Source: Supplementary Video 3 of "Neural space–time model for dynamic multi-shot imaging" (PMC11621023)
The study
Some microscopes build one image from many raw shots taken in sequence, so a moving sample can cause artifacts. The authors present a neural space–time model (NSTM) that estimates the scene and its motion together from the raw shots, without pretraining.

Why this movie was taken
It is the live-cell 3D structured illumination (SIM) example. A live human RPE-1 cell expresses StayGold targeted to the mitochondrial matrix (shown in grey in the first frame). Raw data: 20 planes, 150 nm apart, each with three illumination orientations and five phase shifts; 5 ms exposure, 488 nm laser. The movie is an edited rendering of computed reconstructions, one view at a time: it opens on a tilted plane labelled with z depth (scale bar 5 µm) and ends on a closer view labelled by time point, rotation and phase (scale bar 1 µm). Labels t1, t2, etc. are moments within one acquisition; no clock is printed. The coloured strokes at the end are probably the estimated motion vectors; colour probably codes direction, but this is not stated for this movie.

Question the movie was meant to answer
What do the labelled mitochondria look like in three dimensions, and do they move during a single acquisition, and if so how?

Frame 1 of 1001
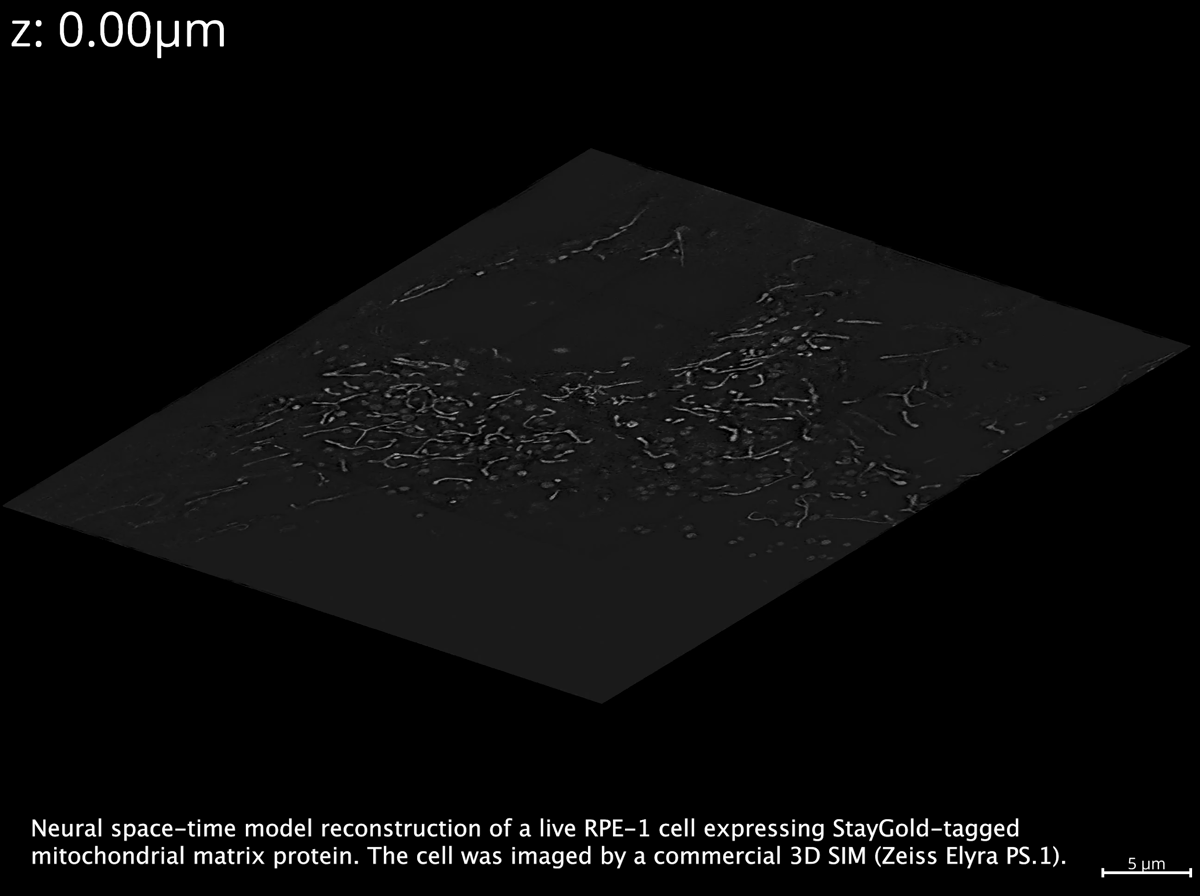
This living RPE-1 cell, a human retinal pigment epithelial line, carries StayGold in the mitochondrial matrix, so the signal marks the compartment inside the inner membrane, where the citric acid cycle runs. In mammalian cells generally, mitochondria form a network remodelled by fusion (mitofusins, OPA1) and fission (Drp1). Kinesin and dynein haul them along microtubules, while actin and ER contacts also push or tether them. The experiment asks how this network is arranged in depth and whether it shifts during one acquisition. The 300 raw exposures alone total 1.5 s, long enough for a motor-driven tubule to travel well beyond SIM resolution.

At this first depth, mitochondria crowd into a broad band as short rods, curved tubules and a few branched forms, with thinner, straighter ones extending into sparser regions. The band borders a nearly empty zone, probably the nucleus or the space beneath it, with a thin strand of mitochondria along its far side. The larger empty area in front probably lies outside the cell. Short pieces need not mean a fragmented network, because one plane cuts tubules that continue above or below. The dimmer round bodies could be rounded mitochondria, out-of-plane tubule parts or signal in other organelles. Motion cannot yet be judged.

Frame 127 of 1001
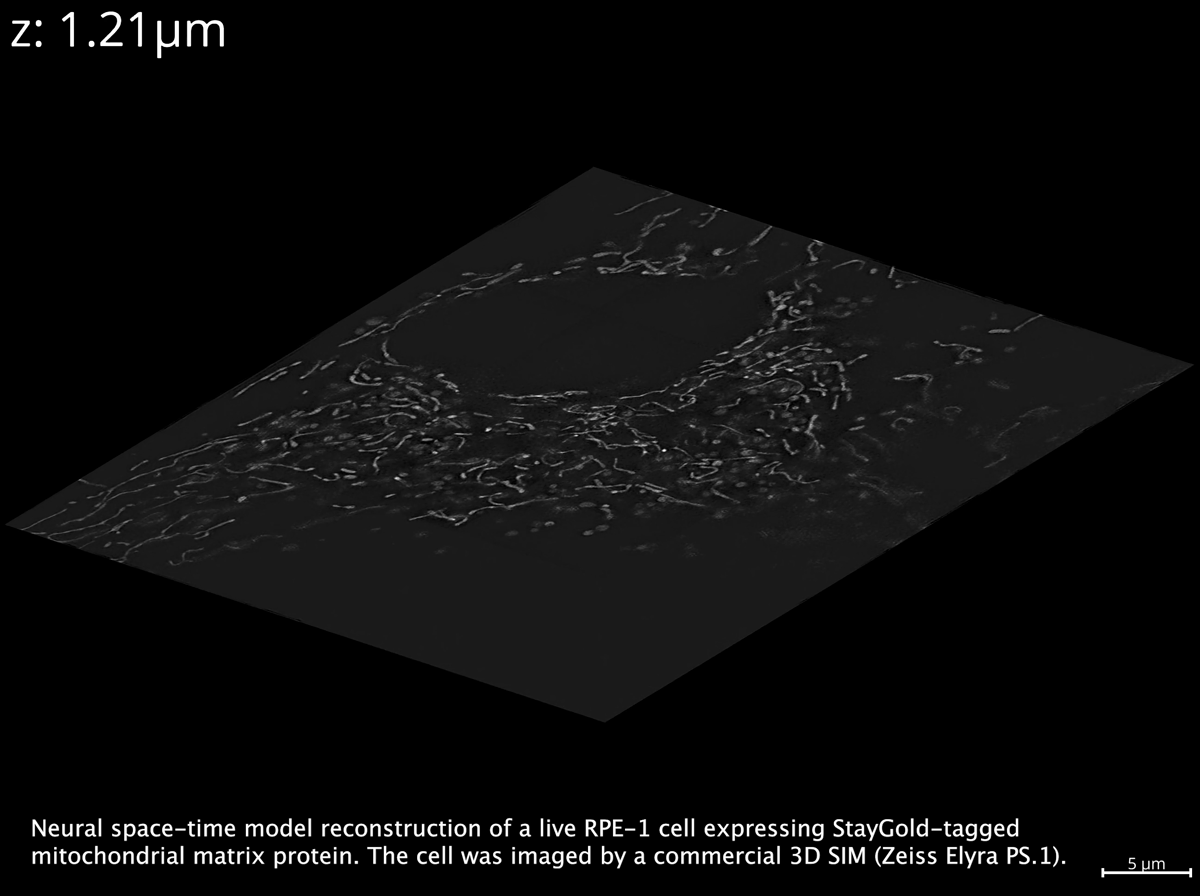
The mitochondria are arranged around the nucleus in three dimensions; these changes are a sweep through depth, up to the last plane at 2.85 µm and back to 1.21 µm, not movement or remodelling. Tubules now outline a sharp oval void that persists through the upper planes, strengthening the earlier reading of it as the nucleus. Most mitochondria pack along one flank, with only a thin chain on the other. That asymmetry would fit microtubules focused at a centrosome on the crowded side, but neither is labelled.

Sparse peripheral mitochondria are sharp at 0.71 µm and largely gone by 1.5 µm, while perinuclear ones persist to about 2.3 µm and only a few remain in focus by 2.85 µm. This fits a thin spread margin rising to a thicker centre, so z = 0 is probably nearer the coverslip. At one end, long, roughly parallel tubules absent or faint at z = 0 run outward, probably along microtubules in an extension.

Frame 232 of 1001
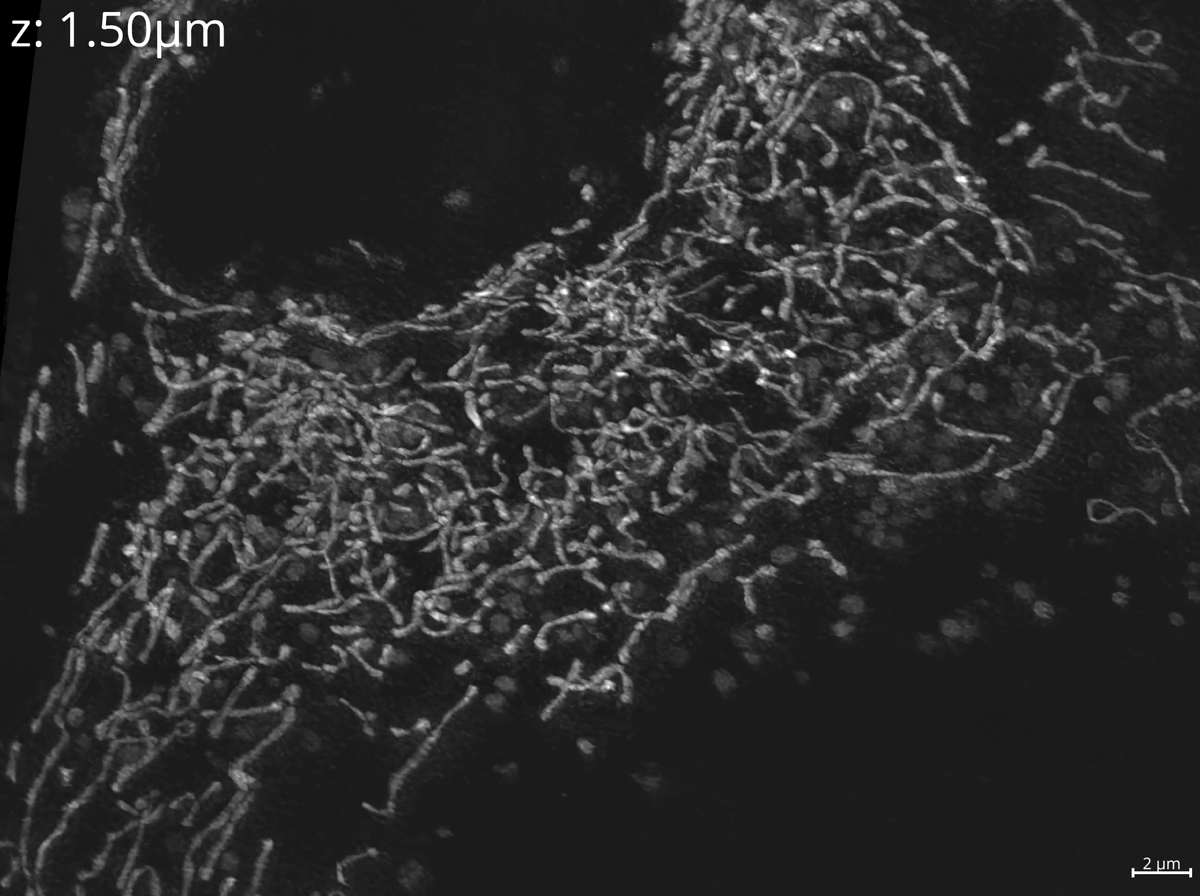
The mitochondria still show no movement: all the planes of the 2.85 µm deep stack are now drawn together as one volume and viewed face-on; the depth label keeps counting to 1.5 µm without changing what is drawn. Many short pieces seen in single planes join into winding tubules several micrometres long, so much of the apparent fragmentation was sectioning. Some tubules branch and a few peripheral ones curl into loops, but crossings in the crowded flank may be overlaps at different depths, and shared matrix cannot be shown without photobleaching or photoactivation.

The nuclear void stays almost empty through the full imaged depth, so few mitochondria lie above or beneath the nucleus within this stack, probably because it fills most of the cell's height there. Tubules hug its border, then straighten and align in the extension, as expected if microtubules guide them.

Many dim bodies remain round, at roughly twice tubule width, making my out-of-plane-tubule reading less likely for these; swollen mitochondria with diluted matrix signal, or lysosomes holding StayGold or autofluorescent material, remain possible.

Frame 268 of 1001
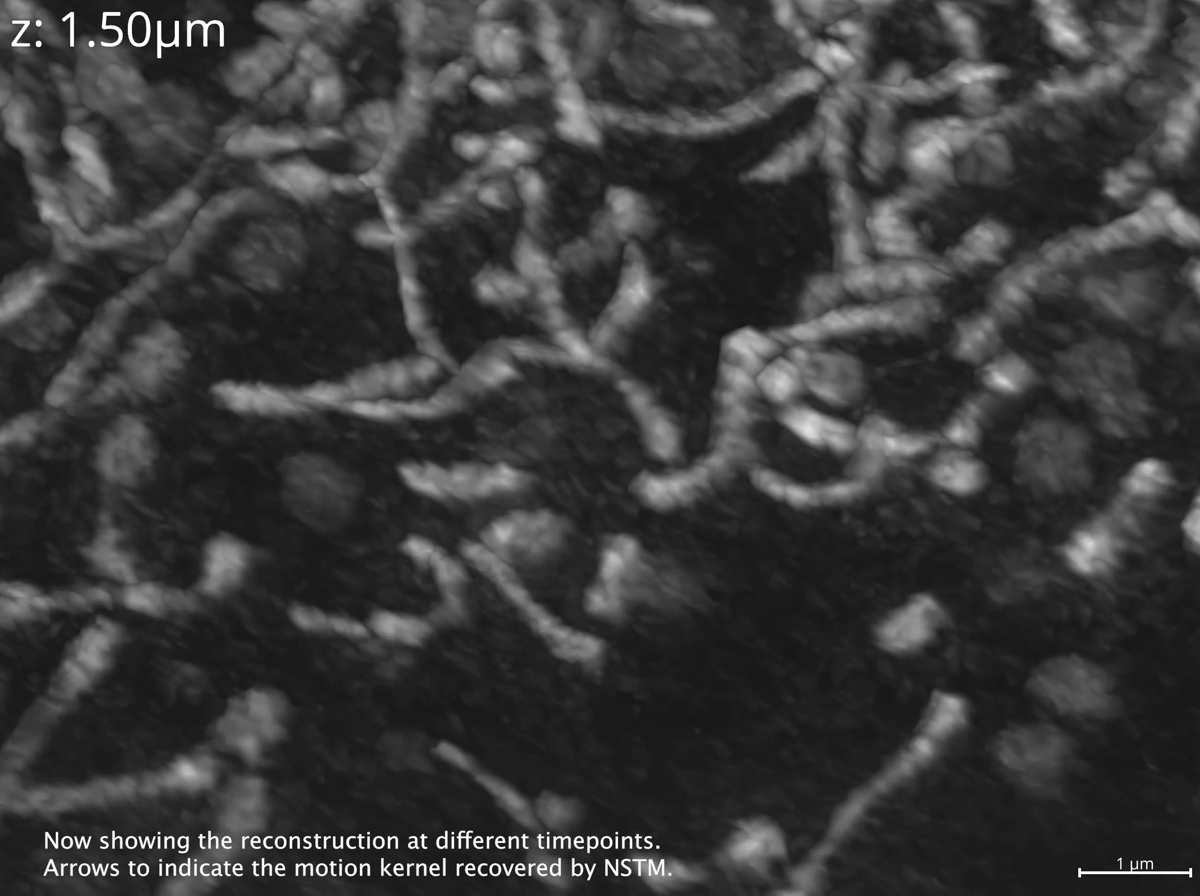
The mitochondria show no movement or remodelling here; the view only closes in on the outer margin of the crowded flank, away from the nucleus, and the same tubules and junctions persist throughout. Here the network loosens into roughly 1 µm rods, hooks and branched tubules about 0.25–0.3 µm wide. One tubule sends several arms from what looks like a true junction, probably made by fusion, though touching neighbours stacked in depth could look alike. The separate rods may be fission products or simply unfused mitochondria; neither event is seen.

Matrix signal is faintly ribbed along some tubules. Cristae exclude matrix protein and could cause this, but SIM reconstruction can also produce such texture. The dim round bodies, about 0.6–0.8 µm across, look diffuse and mottled, so their identity stays open.

The caption now announces different time points. At typical motor speeds of around 0.5 µm/s, directed transport over the acquisition would be obvious at this scale.

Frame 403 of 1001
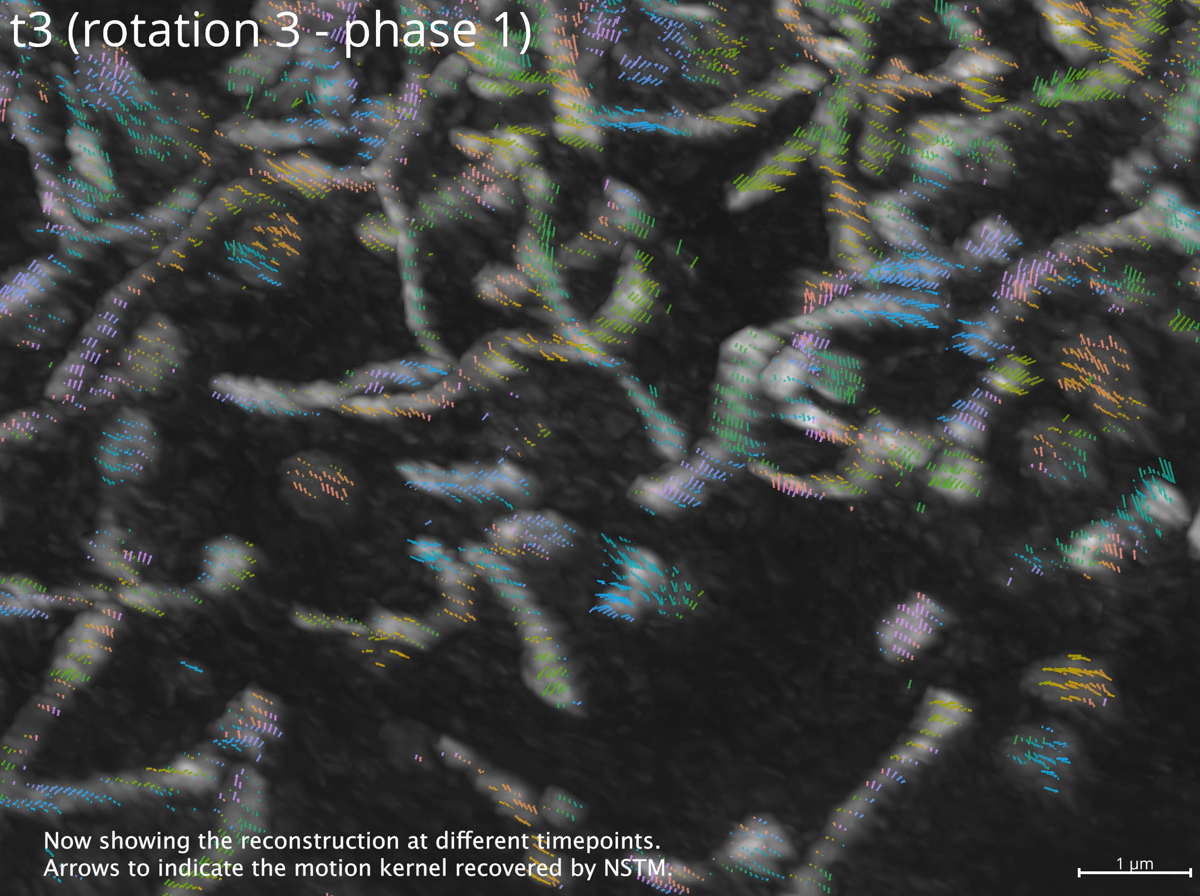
Mitochondria do move within a single acquisition, but they mostly bend, pivot and jiggle locally rather than travel. The clearest case is a short tubule below the branched network: its upper end stays put while its free end swings roughly 0.4–0.5 µm, almost entirely between the first view and t2. That fits a tubule tethered at one end, by the ER or cytoskeleton for example, while a motor, actin or a moving microtubule pulls or pushes the other. By t3 the free end hardly moves further but broadens, perhaps by curling or tilting. Between t2 and t3, a bright compact body nearby shifts about 0.15–0.25 µm and the tip of a rod at the sparse margin is displaced.

The branched tubules keep their junctions with little displacement, and the estimated vectors differ between neighbours, which argues against stage drift or whole-cell movement. Vectors on many mitochondria change direction between intervals, suggesting active cytoplasmic jostling more than sustained transport. The dim round bodies also carry vectors, but these do not identify them. No fission or fusion is evident.

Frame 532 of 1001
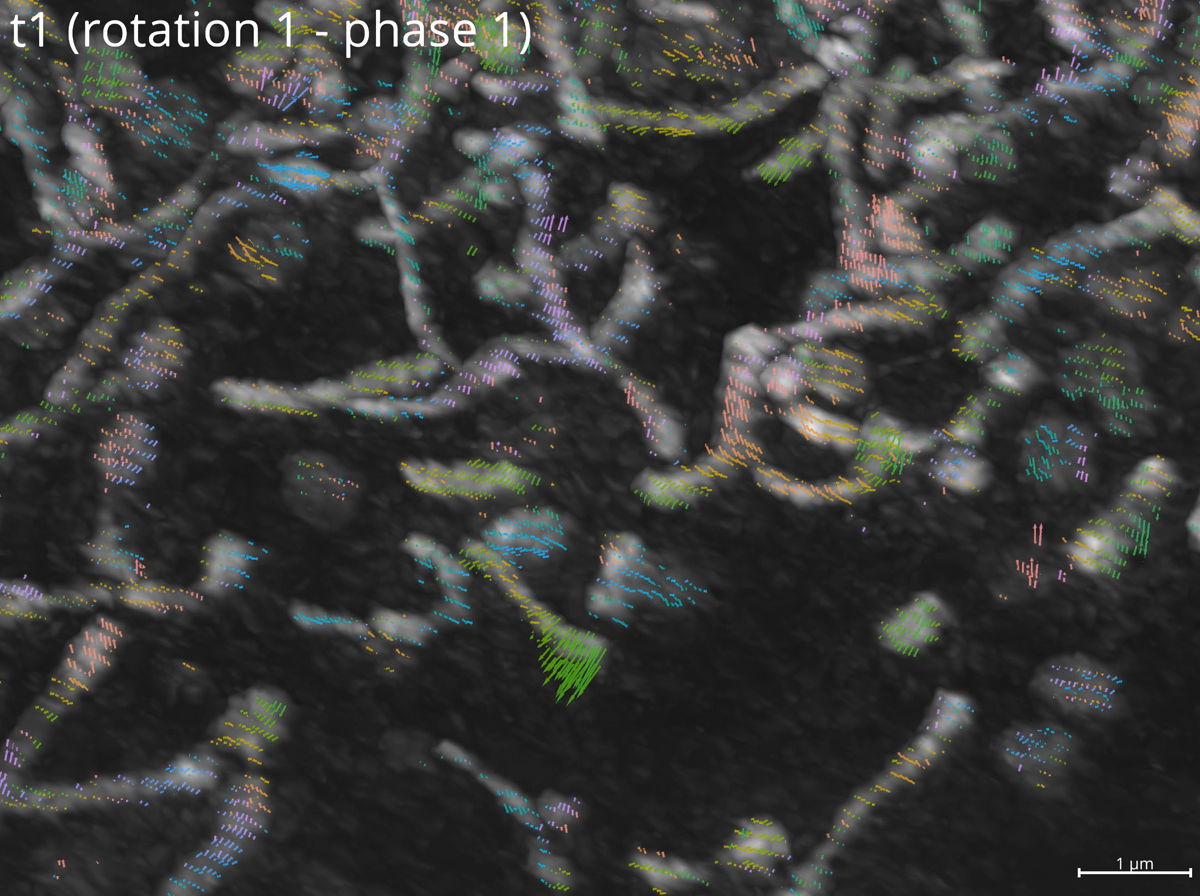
The mitochondria are not retracing their steps: the playback runs backward from t3 through t2 to t1, so the true sequence ends where this interval began. Read forward, the short tubule's free end swings toward its t2 position mainly between t1 and t2, then shifts much less. The vectors lengthen toward that end and almost vanish near the upper end, as expected for pivoting about an anchor rather than travel along a track. If each rotation was completed before the next, the exposures alone put at least 0.5 s between labels, so the tip averaged at most about 1 µm/s. In the same study's ER recording, which prints a clock, rotations start 1.8 s apart; similar timing here would make it nearer 0.3 µm/s. Either is compatible with motor or actin forces.

The nearby compact body is a short rod at t1 and t2, then looks rounder and displaced at t3; tilting in depth could explain this as well as contraction. Around the hooked cluster, vectors differ in direction between the two intervals while the connections persist, supporting local jostling. No fission or fusion is evident.

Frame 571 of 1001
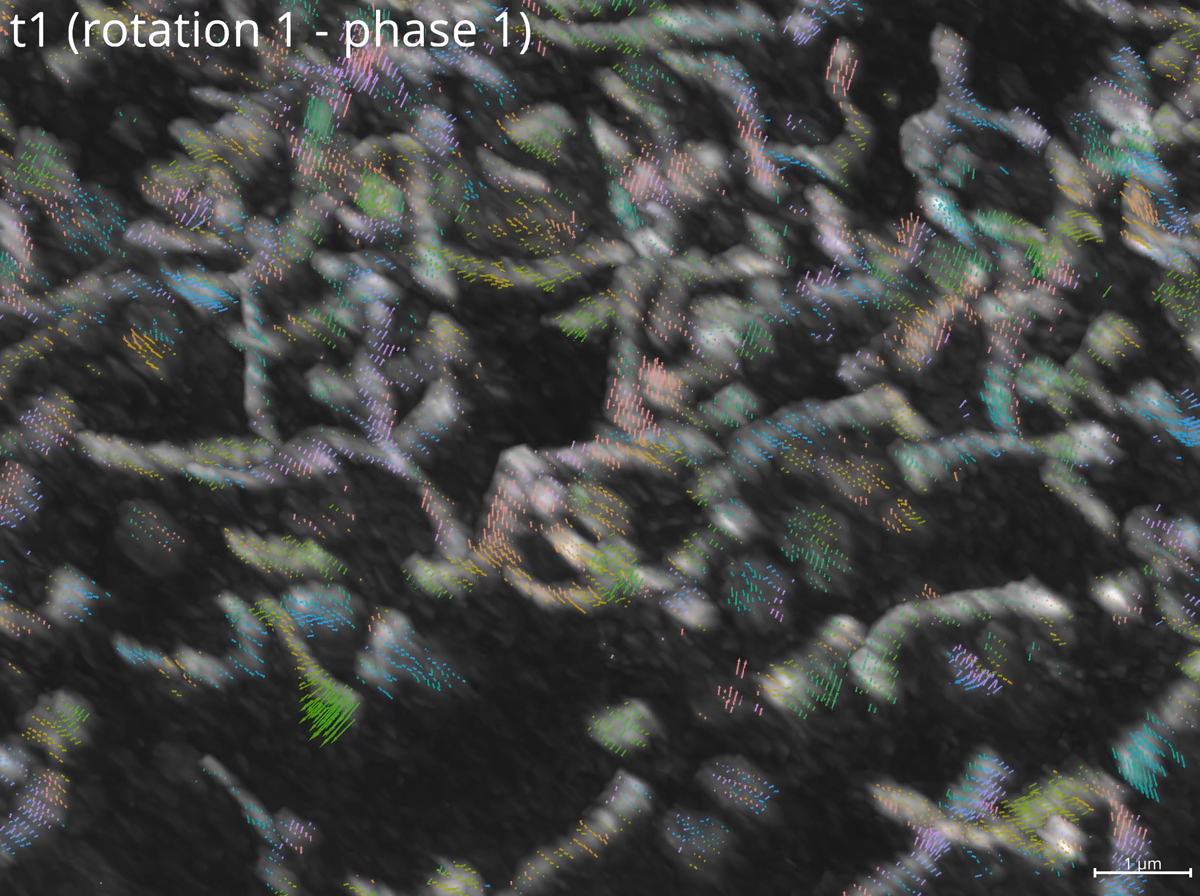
The mitochondria do not advance in time here: the label stays at t1, and the view only turns and widens into more of the crowded flank. What is new is how widespread the local motion is. Estimated vectors point in many directions across the packed network, even on adjacent tubules, so one common drift or cytoplasmic flow is a poor explanation. Many separate pushes and pulls, from motors, actin and moving ER or microtubules, would fit better.

The swinging tubule still has the longest vectors, but it is no longer the only strong mover: a short mitochondrion at the edge of the wider view carries a dense fan of roughly 0.2 µm. By contrast, a long curved tubule at the sparse margin carries few, short strokes, as does much of the branched network. Probably free ends yield easily to small forces, while long or branched tubules are held at several points. That remains a guess, since tethers are unlabelled.

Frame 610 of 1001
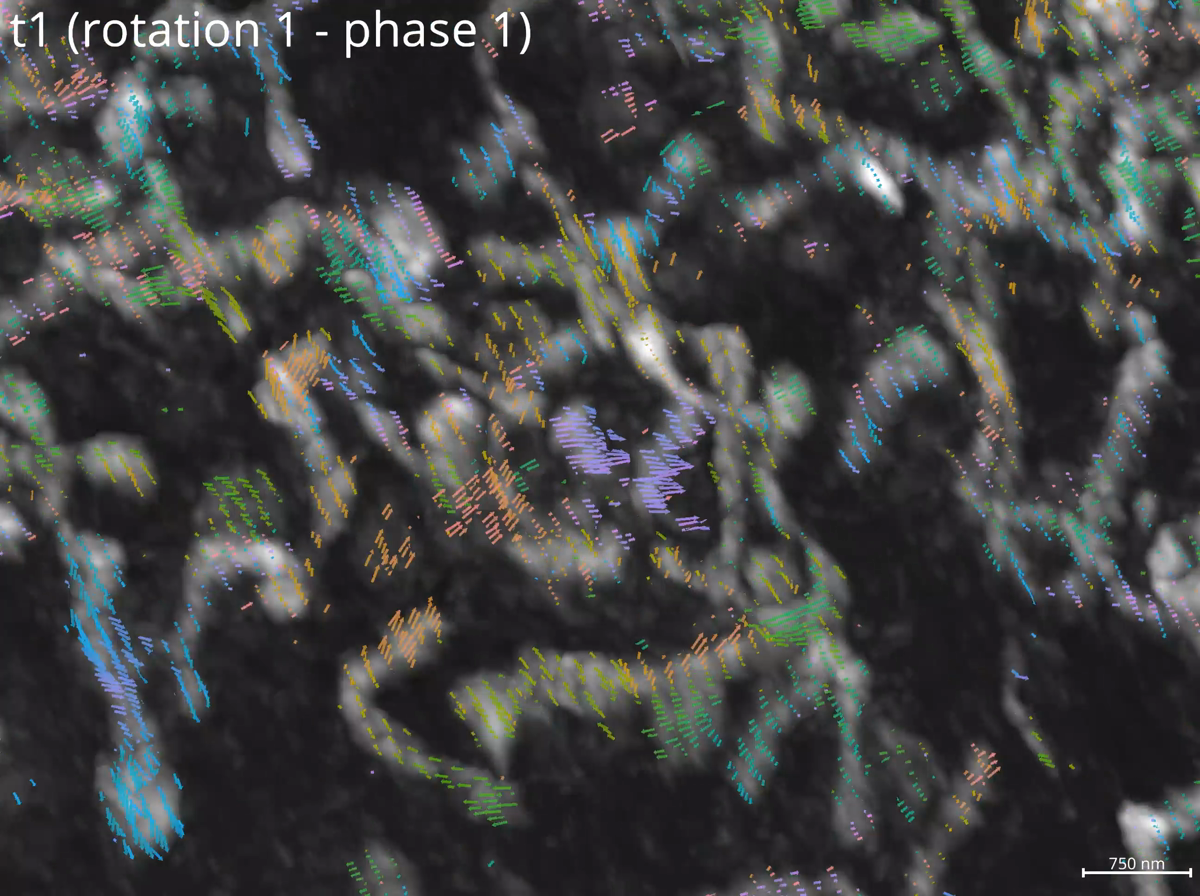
The mitochondria are still held at t1; the view tilts, pulls back over the crowded flank and closes in on another part of it. Here one tubule, roughly 2 µm long, carries vectors of about 0.3 µm nearly parallel to its own length, unlike the pivoting tubule's sideways fan. Sliding along a microtubule, pulled by kinesin or dynein, would produce this, making it the best candidate so far for directed movement. However, depth blur in the oblique views runs in a similar direction, so its elongation or motion may be partly axial, and its sustained travel is untested.

Nearby, two short mitochondria have strokes running across those of their neighbours, again indicating local forces. A long tubule meeting a branch has roughly 0.2 µm strokes that change direction along its length, as if it were bending. This weakens my guess that long or branched tubules are generally held still: several attachments may limit travel yet allow the segments between them to flex.

